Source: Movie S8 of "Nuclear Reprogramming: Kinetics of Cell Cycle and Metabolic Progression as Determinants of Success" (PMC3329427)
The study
The authors compare mouse embryos cloned by nuclear transfer of cumulus cells with embryos fertilized by sperm injection (ICSI), following cleavage timing, gene expression and amino acid turnover. They also derive embryonic stem cell (ESC) lines from fast- and slow-cleaving cloned embryos and from fertilized embryos, and test what these lines can differentiate into.

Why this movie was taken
It is the control, with ESCs from fertilized embryos; companion movies show ESCs from fast and slow cloned embryos. For mesoderm differentiation, embryoid bodies were made in hanging drops (500 ESCs per 20 µl), kept 3 days, then plated on gelatin in medium with 15% serum and no leukemia inhibitory factor. The single panel appears to be transmitted light with no fluorescent marker; the colour is not a reporter. Day of differentiation, frame interval, playback speed and scale are not given. About half of the 524 frames are duplicates. The paper does not identify individual structures in the frames.

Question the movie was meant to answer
What, if anything, moves or changes in the culture under mesoderm differentiation conditions, where, and with what pattern over time?

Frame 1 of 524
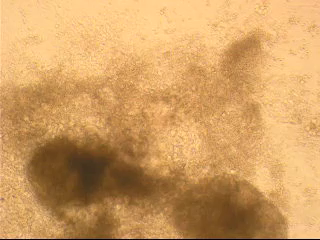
These are embryoid bodies, aggregates of ESCs from fertilized mouse embryos, which have attached to gelatin and are spreading into a multilayered outgrowth. Two thick, rounded masses, joined by a bridge of tissue, are so densely packed that they block most of the transmitted light; they are probably the aggregate cores, and the darkest patch may be the thickest tissue or dead cells trapped inside. Around them cells have moved out or proliferated into a granular sheet that thins toward nearly bare substrate, where only scattered cells or debris lie.

Without leukemia inhibitory factor, ESCs lose the STAT3 signal that supports self-renewal, and contacts and signals within the aggregate let them form derivatives of the germ layers. In other mouse embryoid bodies, some mesoderm becomes cardiomyocytes, often in the outgrowth near the core. Their spontaneous action potentials admit calcium, which triggers release from the sarcoplasmic reticulum and sarcomere shortening; gap junctions spread excitation so a patch twitches together and tugs on its neighbours.

The movie therefore tests whether this control line makes contractile tissue, and where and how regularly it beats. One still shows attachment and outgrowth, but neither cell identity nor contraction; without a marker, rhythmic local movement would be the main evidence.

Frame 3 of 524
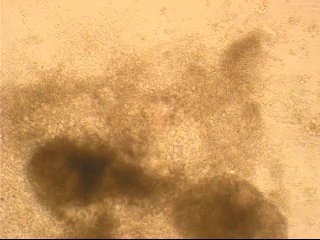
The aggregate cores, the tissue bridge and the far outgrowth hold their positions over these three frames, and no patch of cells starts a new shortening. In the thin, translucent patch between the bridge and the second core, cells keep almost the same arrangement for two frames, then shift very slightly by the third, while the cores do not.

So small a shift could be video compression settling at the start of the recording. It could also be the first recoil of a small contractile group that was already shortened when filming began, with calcium starting to leave the cytosol and the sarcomeres starting to lengthen. I would therefore not take this arrangement as the tissue's resting position. If cardiomyocytes are present, the direction in which these cells move next should tell relaxation from noise.

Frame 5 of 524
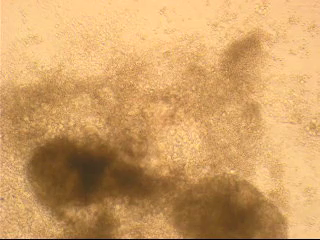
The thin patch between the bridge and the second core is relaxing. Its cells slide back together, away from the gap between the bridge and that core, and cover about half of the full excursion in two frames, leaving roughly a third still to go. The cores, bridge and distant clump do not follow, so this is local recoil and not drift of the dish.

The slight shift in the last interval now reads as the start of this recoil, and the recording as having opened on a contraction. If these are cardiomyocytes, calcium is being pumped back into the sarcoplasmic reticulum and out through the sodium-calcium exchanger, so the sarcomeres let go and stretched neighbours and matrix pull the cells back. With the onset unseen, this is half a beat and gives no rate. Compression is also still settling in these first frames, so a full cycle later is needed to confirm it.

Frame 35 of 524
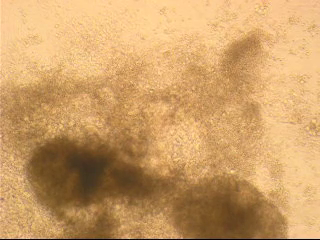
The thin patch between the bridge and the second core finishes relaxing, rests for some 16 frames, then makes a complete beat. The contraction is abrupt: from about frame 25 the cells of the patch and the sheet beyond it are drawn together toward the gap between the bridge and the second core, reaching full excursion in about two frames. They hold for two or three frames and are nearly back by frame 35, so recoil is slower than shortening. The short dark marks among the refractile cells shift and lose definition at the peak, then return. Both cores and the distant clump stay put.

A fast pull, a brief hold and a slower return in the same cells are what a twitch of coupled cardiomyocytes should give: calcium release shortens the sarcomeres almost at once, and relaxation waits for calcium to be cleared. The patch moves within a frame or so as a unit, which suggests that excitation spreads well inside it. Without a marker, the cell type is inferred from this motion.

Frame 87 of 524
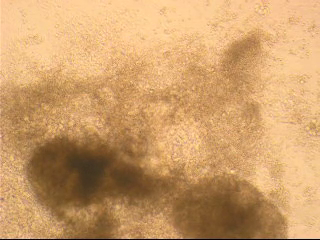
The same patch between the bridge and the second core rests, beats once near frame 67, and relaxes to its starting arrangement by about frame 77. As before, its cells are pulled toward the gap between the bridge and the second core within two frames and return more slowly, and the short dark marks lose definition only while the cells are displaced. The excursion matches the last beat to within about a tenth.

A repeat of this size, place and direction is not what compression flicker would produce. It fits a small cardiomyocyte group driven by pacemaker-like cells that depolarize again to threshold; equal size suggests that excitation recruits the whole group each time. About 41 frames separate this onset from the previous one, but one interval cannot show whether the rhythm is regular. The cores and distant clump still do not move, so the force stays in the thin sheet or is too small to shift the bulky tissue.

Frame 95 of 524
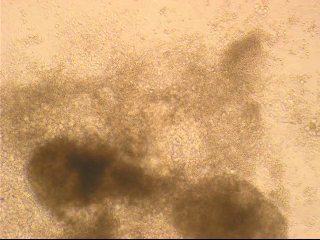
The outgrowth is mechanically quiet. In the patch between the bridge and the second core, the refractile cells and short dark marks keep their spacing from one another and from the bridge, with no shared pull and recoil. If these are cardiomyocytes, they are in diastole, with cytosolic calcium low and pacemaker-like cells still drifting toward threshold.

Beside the bridge, a faint curved border encloses a rounded structure that also holds its size and place. It could be a small fluid-filled cyst, which other embryoid bodies often form, or simply a domed cluster of cells, and the unlabelled image cannot decide. This short run lies well within the pause that followed the previous beat, so the stillness is expected and says nothing against contractile tissue.

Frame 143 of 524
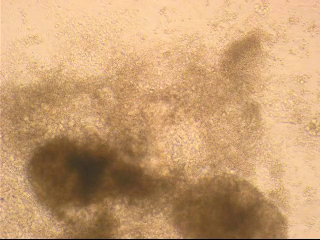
The patch between the bridge and the second core beats once, near frame 110, and ends the interval at rest. Its cells are again drawn toward the gap between the bridge and the second core in about two frames, hold briefly, and are nearly back about ten frames after onset. The rounded structure beside the bridge is tugged a little toward the patch in the same beat and returns with it, so the contraction pulls on attached neighbours. The cores keep their spacing and the distant clump does not move.

This onset comes about 43 frames after the last one, close to the interval before it, so the group may be firing with a fairly steady pacemaker. No slow, sustained contraction, such as smooth muscle-like cells might produce, appears: between beats the sheet returns to nearly the same arrangement instead of being drawn progressively inward. The rounded structure neither swells nor collapses, so whether it is a cyst or a cell cluster is still open.

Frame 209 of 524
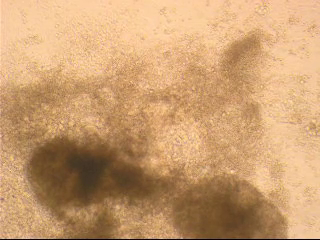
The patch between the bridge and the second core beats once, near frame 174, and ends the interval at rest. This is the brief rearrangement of its refractile cells and short dark marks near the middle of the interval: the cells are pulled together toward the gap between the bridge and the second core, then slide back. The cores and distant clump hold still, and no lasting spreading or retraction follows.

The twitch has the same size and direction as the earlier ones, but the pause before it was about 64 frames, roughly half as long again as the previous two. The contraction is therefore steady in strength while its timing is not. In a small cardiomyocyte group this could come from pacemaker-like cells that depolarize unevenly, or from an impulse that failed to reach the patch; motion alone cannot tell these apart. With every frame examined, no weaker twitch fills the gap.

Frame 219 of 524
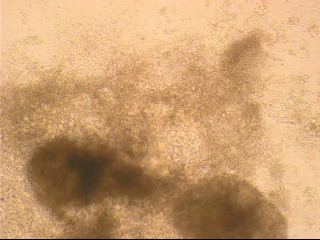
The patch between the bridge and the second core contracts at the end of this interval, after a quiet start. Its refractile cells and short dark marks hold their arrangement until about frame 216. Then, within two or three frames, the cells are pulled toward the gap between the bridge and the second core, the marks shift and lose definition, and the denser tissue on the far margin of the patch moves in after them. The cores, distant clump and scattered cells on the bare substrate stay put, so neither stage drift nor a focus change explains it.

If these are cardiomyocytes, pacemaker-like cells have reached threshold and calcium-driven shortening is drawing coupled neighbours along. Frame 219 falls at the peak of the twitch, before recoil. The pause since the last onset, about 43 frames, is back to the shorter length seen earlier, so the previous long pause was not a lasting slowing.

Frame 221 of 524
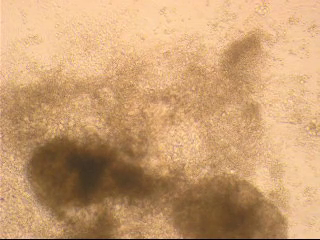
The patch between the bridge and the second core begins to relax. Its cells stay near full displacement for one more frame, then slide back by about a third of the excursion in all, so the short dark marks among the refractile cells become clearer and the denser tissue at the far margin withdraws. The cores and distant clump stay still.

If these are cardiomyocytes, calcium would be returning to the sarcoplasmic reticulum and leaving through the sodium-calcium exchanger, freeing the sarcomeres to lengthen as stretched neighbours and matrix pull them back. Shortening was almost complete within two frames, but recoil is only partial at this point. That asymmetry, seen in the earlier beats too, is expected when calcium rises by a sudden release and falls by slower removal.

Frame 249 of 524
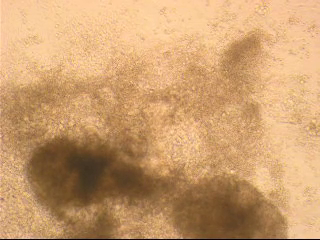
The patch between the bridge and the second core finishes relaxing early in this interval, then rests. Most of the excursion is recovered within three frames and the remainder creeps back over roughly the next ten, after which the refractile cells and short dark marks keep their arrangement to the end. The rounded structure beside the bridge settles back with them, so its displacement in the beat was reversible, as expected of attached tissue that is tugged and released.

The fast early recoil probably follows the fall in cytosolic calcium as sarcomeres let go; the slow tail may be viscoelastic creep in the sheet and its matrix. After that the cells stay relaxed while pacemaker-like cells drift toward threshold again. The cores and distant clump never follow, so the contractile group is small or held back by its attached surroundings.

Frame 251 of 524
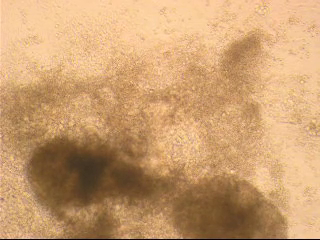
The outgrowth stays at rest, and the patch between the bridge and the second core does not begin another twitch. Its refractile cells keep their arrangement, and both cores hold still. The distant clump and the sheet's free edge change slightly in grain and contrast, but they keep their outlines and their spacing from the scattered cells on the bare substrate, so nothing there shortens or pulls.

The rounded structure's curved border varies slightly in sharpness while the structure itself stays in place, so border contrast alone is a poor gauge of pull; its displacement during beats is the better one. If the patch contains cardiomyocytes, they are still relaxed, with pacemaker-like cells below threshold. This adds only two frames to the pause after the last beat.

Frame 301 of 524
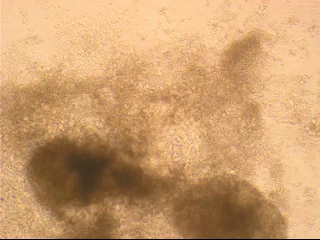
The patch between the bridge and the second core beats once in this interval, with onset near frame 268, and relaxes fully before the end. Its cells are pulled toward the gap between the bridge and the second core within two frames, the short dark marks lose definition while displaced, and the earlier arrangement is back some ten frames later and persists. A slight change in grain near the end affects the whole field at once, cores included, and is compression refreshing the picture, not a second twitch.

The onset comes about 51 frames after the last, and the excursion matches the earlier beats. The patch therefore keeps an all-or-none character: whatever the length of the pause, each excitation appears to recruit the whole group to about the same shortening. The cores and distant clump stay still, so the pull remains local or is too weak to move them. Without a marker, cardiomyocyte identity remains inferred.

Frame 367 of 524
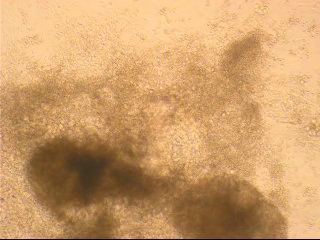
The patch between the bridge and the second core beats twice, near frames 314 and 346, and is at rest again at the end. Each time its cells are drawn quickly toward the gap between the bridge and the second core, hold for two or three frames, and return more slowly, with the short dark marks clear again between beats. The cores, distant clump and outgrowth edge hold their positions throughout.

The two onsets are only about 32 frames apart, a shorter pause than any before, yet the second twitch is nearly as large as the first. Cells that still shorten fully after a short pause have probably had time to refill their calcium stores and recover excitability, so the uneven timing more likely arises in the pacemaker or in conduction to the patch than in the contractile machinery. Motion alone does not prove that.

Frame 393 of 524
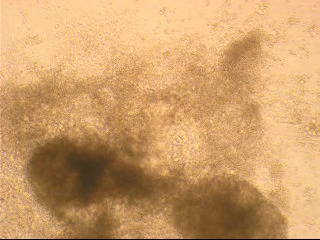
The patch between the bridge and the second core starts this interval at rest, beats once with onset near frame 371-372, and is relaxed again by the middle. The cells are pulled toward the gap between the bridge and the second core, hold for two or three frames and recoil; the familiar short dark marks then keep the same arrangement to the end.

This beat follows the last by only about 26 frames, the shortest pause yet, so two quick intervals come in a row after a run of longer ones. The excursion is still about the same. If these are cardiomyocytes, the pacemaker-like cells have temporarily sped up, or an impulse that sometimes fails now gets through every time. The aggregate cores, distant clump and outgrowth edge never follow, so the contraction stays local.

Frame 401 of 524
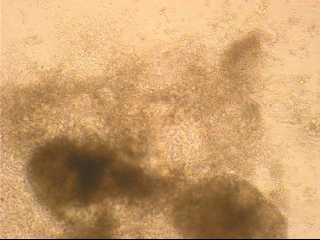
The outgrowth stays at rest, extending the pause after the last beat. In the patch between the bridge and the second core, the short dark marks keep the same arrangement among the refractile cells. At the outgrowth's free edge, a small dense cluster of cells changes slightly in grain and contrast, but it holds its distance from the scattered cells on the bare substrate, so there is no sign of a second contractile site there.

The rounded structure beside the bridge also keeps its place, as expected when the patch is not pulling on it; small changes in the sharpness of its border are optical. If the patch contains cardiomyocytes, they are relaxed, with pacemaker-like cells below threshold. The pause since the last onset, near 30 frames, already exceeds the one before it, so the two quick beats were not the start of a lasting faster rhythm.

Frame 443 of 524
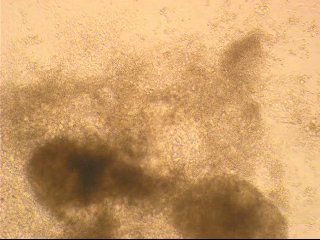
The patch between the bridge and the second core beats once, near frame 420, and is relaxed again by about frame 433. Its cells are drawn toward the gap between the bridge and the second core in about two frames, hold, and slide back; the short dark marks are displaced and softened at the peak, then return. The rounded structure beside the bridge is tugged toward the patch in the same beat. The cores and outgrowth edge are unchanged, so there is no slower contraction or spreading.

The onset comes about 48 frames after the last, nearly twice the pause before it, while the excursion stays the same. Unequal pauses with equal twitches show that this culture fires irregularly. Cocultures elsewhere suggest one possible cause: adult fibroblasts made mouse ESC-derived cardiomyocytes beat much less regularly than mesenchymal stem cells did (PMC4736407), so non-muscle cells in a mixed outgrowth might disturb the pacing here too.

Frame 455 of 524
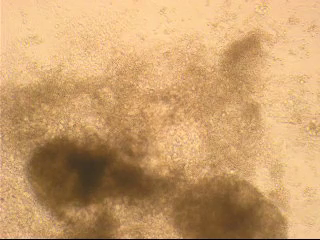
The patch between the bridge and the second core beats again, with onset near frame 449, and is about two-thirds relaxed by the end. Its short dark marks hold their arrangement at first. Then the cells are pulled toward the gap between the bridge and the second core, denser tissue at the far margin moves in after them, and from about frame 452 the whole group slides back. The cores, distant clump and scattered cells on bare substrate keep their places, so the change is local and not stage drift.

The pause before this beat was about 29 frames, among the shortest so far, directly after one of about 48. If the patch contains cardiomyocytes, pacemaker-like cells reached threshold sooner this time, while calcium-driven shortening drew coupled neighbours as far as in any other beat. The remaining displacement at the end is the slow tail of relaxation, as in earlier beats.

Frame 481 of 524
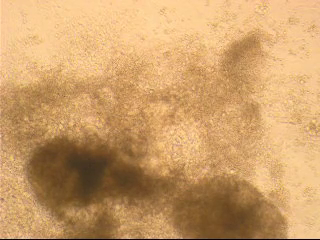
The patch between the bridge and the second core completes its relaxation in the first several frames and then rests. The short dark marks among the refractile cells settle back into their usual arrangement and keep it to the end. The cores, distant clump and outgrowth edge hold still, so again nothing bulky follows.

A quick recovery and then a longer quiet phase fit a small cardiomyocyte group clearing calcium and recoiling against its attached surroundings. The denser-looking band at the patch's far margin is present at rest too; its movement with the patch, and not its presence, marks a beat. By the end the pause since the last onset is about 32 frames, already longer than the one before that beat, which continues the uneven timing.

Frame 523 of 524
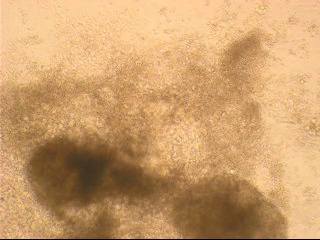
The patch between the bridge and the second core beats once more, with onset near frame 498, and relaxes to rest. The twitch is as large as the others: the cells are pulled toward the gap between the bridge and the second core, hold briefly and slide back. A very small jump of the whole picture near frame 512 moves the background as well and is not a contraction.

Across the movie this fertilized-embryo line shows repeated, local beating in the thin outgrowth: twelve complete twitches, plus one already under way at the start. Pauses between onsets run from 26 to 64 frames, with a mean near 43, but the excursion hardly changes, so timing is irregular while strength is steady. The cores, distant clump and outgrowth edge do not follow, and the tissue shows no lasting contraction, spreading or retraction. Beating makes cardiomyocytes, and hence mesoderm differentiation, very likely, although no marker confirms the cell type, and the unknown playback speed leaves the rate in beats per minute open.

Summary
Embryoid bodies from fertilized-embryo ESCs, plated without leukemia inhibitory factor, have attached and sent out a multilayered outgrowth around two thick cores joined by a tissue bridge. In other embryoid bodies, some mesoderm becomes cardiomyocytes: pacemaker-like cells reach threshold, calcium triggers sarcomere shortening, gap junctions recruit neighbours, and calcium removal lets the tissue recoil.

One thin, translucent patch between the bridge and the second core beats throughout the movie. The recording opens on a contraction that relaxes over frames 3–8. Twelve complete beats follow, with onsets near frames 26, 67, 110, 174, 217, 268, 314, 346, 372, 420, 449 and 498. In each, the cells are pulled toward the gap between the bridge and the second core in about two frames, hold for two or three, and have recovered most of the excursion about seven frames after onset, with a slower tail. The cores, distant clump and outgrowth edge do not follow, and the tissue neither spreads nor retracts.

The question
The movie answers it. What moves is a patch of the thin outgrowth and the sheet attached to it, about 7% of the field, while the bulky tissue stays still. The shift is small, at most 3–4% of the patch's width, but it has the same direction and nearly the same size in every beat and is absent between beats, so video compression does not explain it. The pattern is repeated but irregular: pauses between onsets range from 26 to 64 frames (mean 43, standard deviation 11). Because playback speed is not given, the rate in beats per minute remains unknown. Rhythmic local contraction makes cardiomyocytes very likely, and the authors title the companion movies of cloned lines "beating cardiomyocytes", but without a marker the cell type, and hence mesoderm differentiation, is still inferred.

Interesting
Timing varies while strength does not. The interval between beats changes more than twofold, yet the patch's excursion stays within about a tenth. This points to uneven pacemaking or conduction failure before the patch, with the contractile response all-or-none. In the companion movies the fast and slow cloned lines beat more regularly (interval variation about 5% and 12%, against 25% here), but with one field per line this says nothing about the lines in general. Mouse ESC-derived cardiomyocytes cultured with adult fibroblasts beat less regularly than those cultured with mesenchymal stem cells (PMC4736407), so local cell mixture is one possible cause. Confidence in the irregularity is high, in its cause low. Electrical pacing with calcium imaging would separate pacemaker from conduction faults.

The beat stays in one thin patch while the adjoining bridge barely moves and the cores do not move detectably. Contractile cells may be confined there, excitation may fail to spread, or thick tissue may hide or resist the pull. I am sure of the location but not the cause. Troponin T and connexin 43 staining with calcium imaging would distinguish these.

A rounded structure beside the bridge is tugged toward the patch in every beat and springs back, so it is mechanically attached to the contracting sheet. Whether it is a fluid-filled cyst or a domed cell cluster is open; small changes in the sharpness of its border between beats are probably optical. Optical sectioning with membrane dye and endoderm markers would show whether it has a lumen and what lines it.

